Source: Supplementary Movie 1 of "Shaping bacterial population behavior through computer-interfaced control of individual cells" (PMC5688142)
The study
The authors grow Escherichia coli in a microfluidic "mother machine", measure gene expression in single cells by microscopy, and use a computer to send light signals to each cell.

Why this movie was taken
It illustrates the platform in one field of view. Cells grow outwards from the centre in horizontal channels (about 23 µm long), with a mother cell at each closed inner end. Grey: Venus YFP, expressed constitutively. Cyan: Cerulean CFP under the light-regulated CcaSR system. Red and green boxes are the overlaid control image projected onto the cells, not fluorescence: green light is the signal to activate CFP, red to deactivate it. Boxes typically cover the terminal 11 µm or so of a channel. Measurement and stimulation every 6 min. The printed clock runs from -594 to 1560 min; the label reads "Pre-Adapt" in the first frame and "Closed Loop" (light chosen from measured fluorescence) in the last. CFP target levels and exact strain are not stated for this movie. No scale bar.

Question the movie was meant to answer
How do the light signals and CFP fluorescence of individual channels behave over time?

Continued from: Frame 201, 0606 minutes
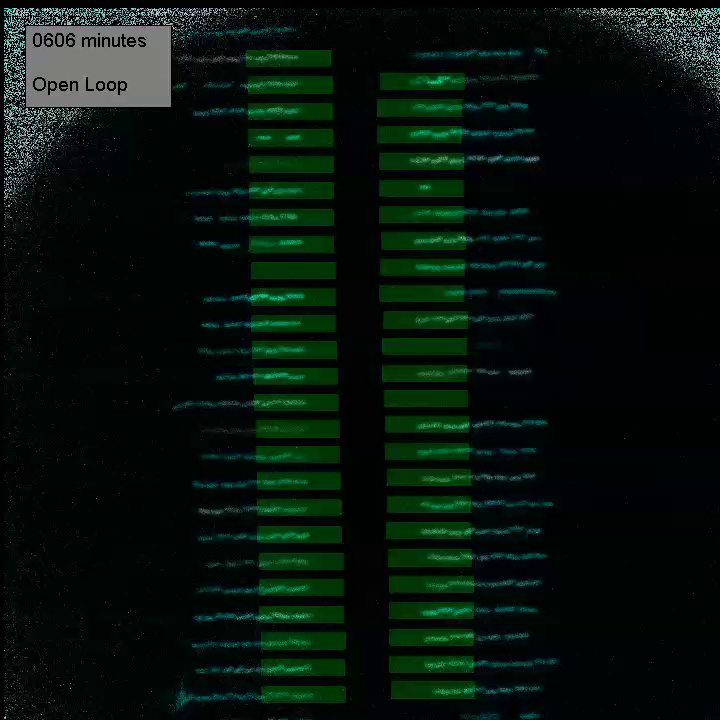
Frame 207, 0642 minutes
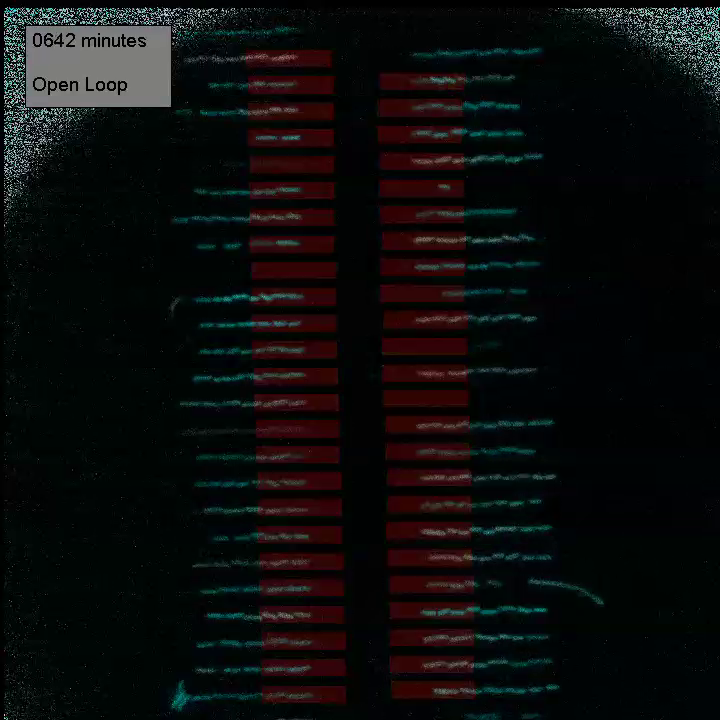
The lineages keep averaging pulsed light while their outermost members leave in larger pieces. One file's end cell, about 15 µm long and probably filamentous, pushes beyond its mouth by 612 minutes, bends sharply with the flow and is gone by 630; its inner relatives remain. At 642 a second lineage releases a still longer curved cell or unseparated chain, about 17 µm, leaving a gap behind it. Such elongation probably reflects delayed division in some daughters. Their departure carries CFP out of the channel, but only growth dilutes it in the cells left behind.

After common green at 612, opposite commands alternate, then all share green at 636 and red at 642, giving one group four greens and the other three. CFP stays intermediate. A few outer daughters look richer in CFP, close to frame-to-frame variation.

Both cells of the refounded lineage have lengthened by roughly 40%, narrowing the gap between them, without clearly dividing. The compact lone cell lies about 4 µm further outward without having grown, and the dim boxed cell has not recovered.

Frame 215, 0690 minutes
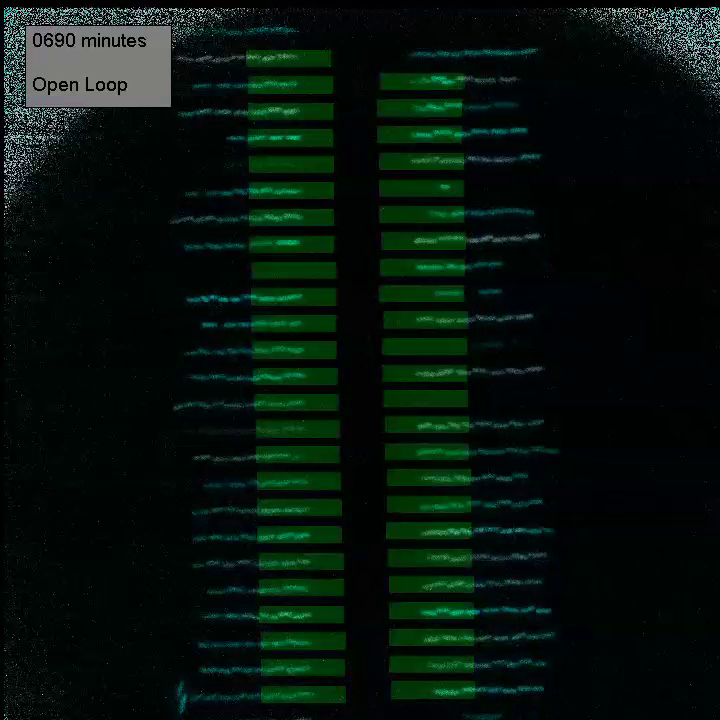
The lineages are replacing lost daughters by growth while still averaging pulsed light. The long curved cell or chain at one mouth is gone by 648 minutes, and the inner cells it left have since refilled about 5 µm of channel. Another file releases its end cell between 660 and 666, then regains roughly 4 µm by 690. Elsewhere loss is ahead: two files shed several micrometres of daughters after 672.

The refounded lineage has gone from two cells and a gap to a continuous file about two-thirds longer, extending past its box. Its outermost part, free of tint, is clearly CFP-rich, so new synthesis is probably keeping pace with dilution.

Opposite commands at 660, 672 and 684, with shared green at 648, 666 and 690, cause no obvious CFP swing. A few files' outer daughters look more Venus-like, but not consistently by group.

In one file the dim innermost cells now end nearly 2 µm further out, through slippage or loss of the mother. The compact lone cell still does not grow.

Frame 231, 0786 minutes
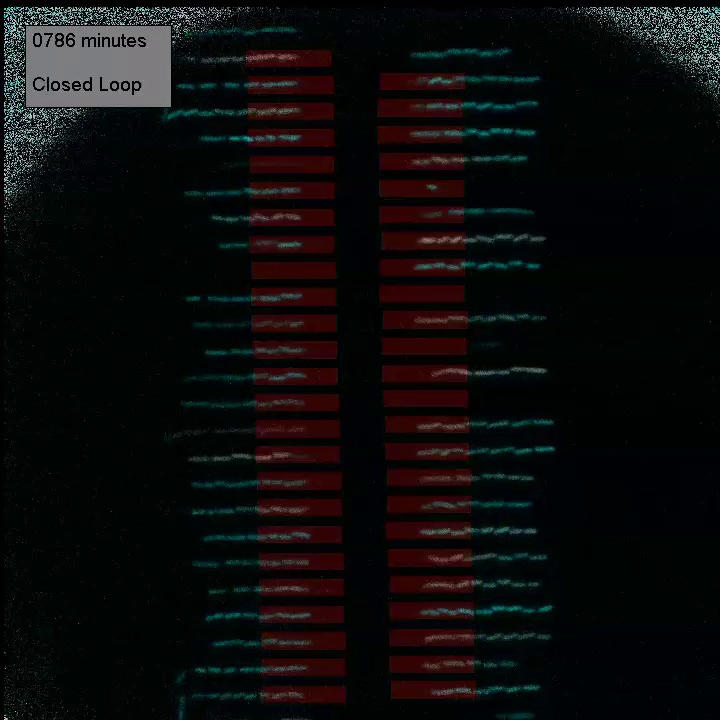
Feedback has begun: the label reads Open Loop at 780 minutes and Closed Loop at 786, so light should now answer each lineage's measured CFP. All channels read red at 786, empty ones included, so this frame cannot yet show individual decisions. Red would fit CFP above target, but a default command is also possible. The cells enter control unevenly: the group given more green still averages more CFP, but within each dose group boxed CFP spans roughly three- to fourfold, although its members received identical light. That cell-to-cell variation is what feedback must correct. This red is too recent to judge a response.

The refounded lineage continues to recover, lengthening by nearly half to fill most of its channel. In contrast, a short file lacking an anchored mother loses its outer cell. The remaining cell lengthens by 756 and has apparently divided by 768, its products far apart; both are gone by 786, probably washed out. Another file's inner end shifts outward about 2 µm after 768, by slippage or loss of the mother. The compact lone cell slides inward without growing.

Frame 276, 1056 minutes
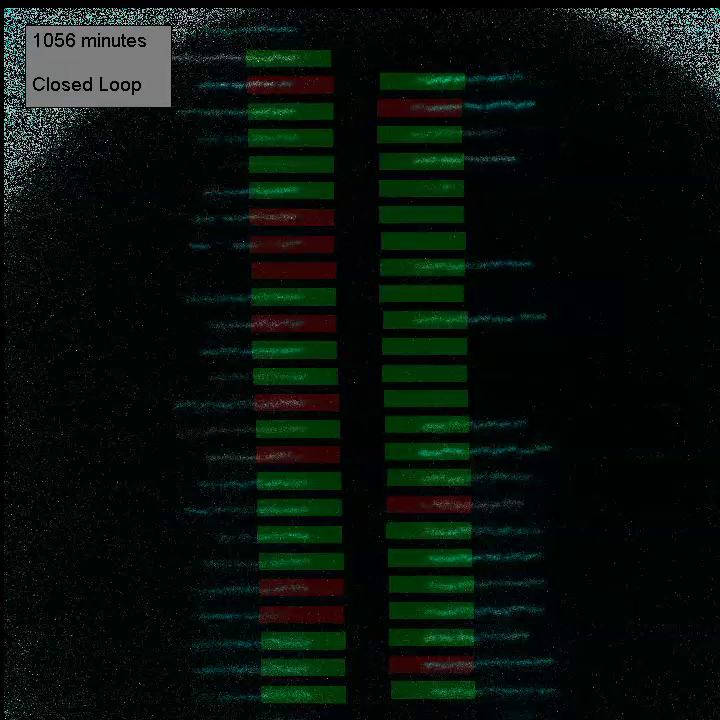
The controller is now treating lineages separately, and it is drawing them together. Commands diverge at 792 minutes, one update after the uniform red, which was therefore probably a default. Among lineages whose light keeps switching, boxed CFP spanned three- to fourfold within each former dose group at about 790 minutes. By 910 to 970 the relative spread has at least halved, while the group averages stay apart, which suggests separate targets. Green tends to follow low CFP, as negative feedback should give. Most empty channels get green, as expected if missing CFP reads as below target.

Some files are held on red although most of their cells hold little CFP. In several of these the innermost cell stays CFP-richer than the file beyond it, probably because it is not growing. If the computer reads that cell, it drives its relatives too low.

Two lineages dim in both reporters from the closed end outward, one by about 860 minutes and another by 1056, as if a weakly expressing mother's descendants were replacing the rest. Green does not restore them; plasmid loss is one guess.

Two bright Venus files disappear by 876, and another loses its innermost cells between 918 and 966. The blur at 1056 affects that image alone.

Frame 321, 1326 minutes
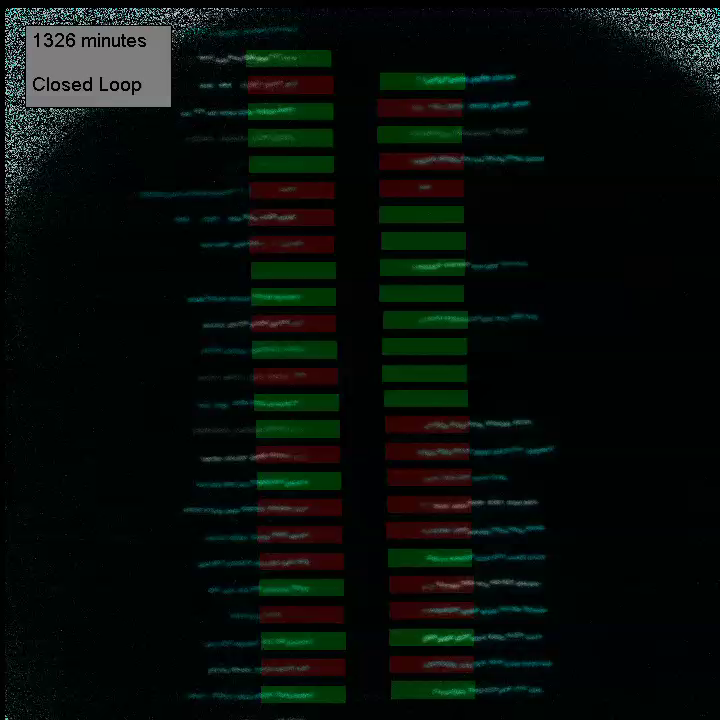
The controller is now switching most lineages back and forth, as expected if each file's CFP hovers near its target. Of the files fully green at 1056 minutes, many are red by 1326, and several alternate in between. Two bright Venus files stay red throughout, while the dim lineage remains green, as expected if it expresses too little to reach target. One file changes from green to red by 1194 and stays red; even its untinted outer daughters later look more Venus-dominated, consistent with CFP dilution. Two other red-held files become dim except for a small, CFP-rich cell at the closed end, which probably no longer grows; the controller appears to be answering that cell rather than the lineage.

The lone compact cell supports this reading: it tends to receive green when it has slid outward and red when it lies nearer the closed end, as if only the innermost zone were measured. An empty channel changes from red to green, so its command probably follows background noise.

Growth still resets the files. One reduced to its boxed cells at 1146 more than doubles in length by 1194, implying a doubling time near 40 minutes. Another, intact at 1278, is splitting by 1326: a long cell or chain protrudes well beyond its mouth, leaving a small inner cell.

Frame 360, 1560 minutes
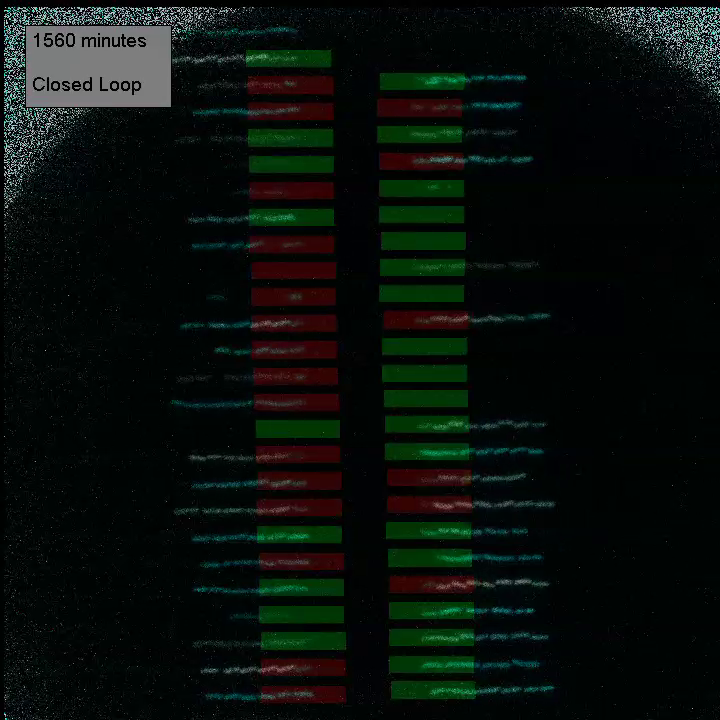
The controller is still steering lineages one by one, holding many near a switching point rather than making all files look alike. Several files alternate between green and red, as expected if their CFP hovers near target. But the spread between lineages has widened again since about 1000 minutes, as some drift out of reach. One file turns red by 1362 and stays red; its innermost cell is CFP-richer than the rest, and its untinted outer daughters become more Venus-dominated, probably as growth dilutes old CFP. Two bright Venus files remain red although almost no CFP is left in their growing cells, so the command does not follow the file as a whole. Another stays green yet ends dim and Venus-like, suggesting weak expression or a response that green cannot rescue.

Cell loss limits control. One dim file empties between 1446 and 1518 minutes and still receives green. The split file regrows past its box, loses that chain by 1482 and has not refilled by 1560, perhaps because its remaining cells are impaired. Another loses most cells after 1518. The compact lone cell slides outward, undivided and now much fainter, so bleaching or slow protein loss may matter when growth does not dilute.

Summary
Each channel holds an *E. coli* lineage that grows from its closed end and sheds daughters at the mouth. From other work, green light activates CcaS-CcaR signalling and the CFP promoter, and red reverses it. Growth probably sets how fast old CFP disappears.

Under red from -594 minutes, CFP fell slowly at first, faded widely by -366 and reached a low baseline in most lineages by about -240, in the last by about -100. Pulsed green from 12 minutes restored CFP in most lineages by 126. Two preset open-loop programs ran from the start, green in about 73% and 55% of updates. CFP settled at levels matching these doses, the greener group about 1.6 times higher, without following single pulses, so the cells averaged light as synthesis balanced dilution.

Closed loop began at 786 minutes, with individual commands from 792. Spread within each group at least halved by about 910 to 970 while the groups stayed apart, then widened as lineages failed. By 1560 minutes about nine addressed channels look empty, and nearly all of these receive green.

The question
The movie answers it largely for light and partly for CFP. Light is clear: shared red at -594, paired preset programs in open loop (split at 240, shared green at 258, shared red at 540), and lineage-specific commands at 1560. CFP shows loss in Pre-Adapt, dose-dependent recovery, and convergence after feedback, with green tending to follow low CFP. Control probably reads only the innermost cell, so several red-held files have a CFP-rich inner cell and CFP-poor daughters. Accuracy cannot be judged, because targets and calibrated traces are absent. Venus also looks dim wherever CFP is high, probably from the overlay, so Venus-dominated mainly means low CFP.

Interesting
1. Files without a box keep CFP while red-lit neighbours lose it, and one still has it at 1560 minutes. In other work dark expression is no higher than under red (PMC5007438), so imaging light, or later stray green, is more likely than darkness. I am fairly sure of the pattern, not the cause. Test: vary imaging dose in unstimulated cells, with CcaS-null controls.

2. One isolated cell stays undivided to 1560 minutes while slowly fading. Another grows slowly from 144, divides by 276 and 408, then speeds up and refounds a lineage after 558. This could separate lasting arrest from slow recovery. Regrowth is clear; the cause is a guess. Test: membrane-potential and DNA-damage reporters with growth tracking.

3. Several lineages dim in both reporters from the closed end outward (about -60, 830 and 1050 minutes), and green does not rescue them. A heritable loss of expression in the mother, such as plasmid loss, would fit; confidence is low. Separately, some end daughters reach 15 to 17 µm. Test: recover dim cells and sequence them; add an SOS reporter.

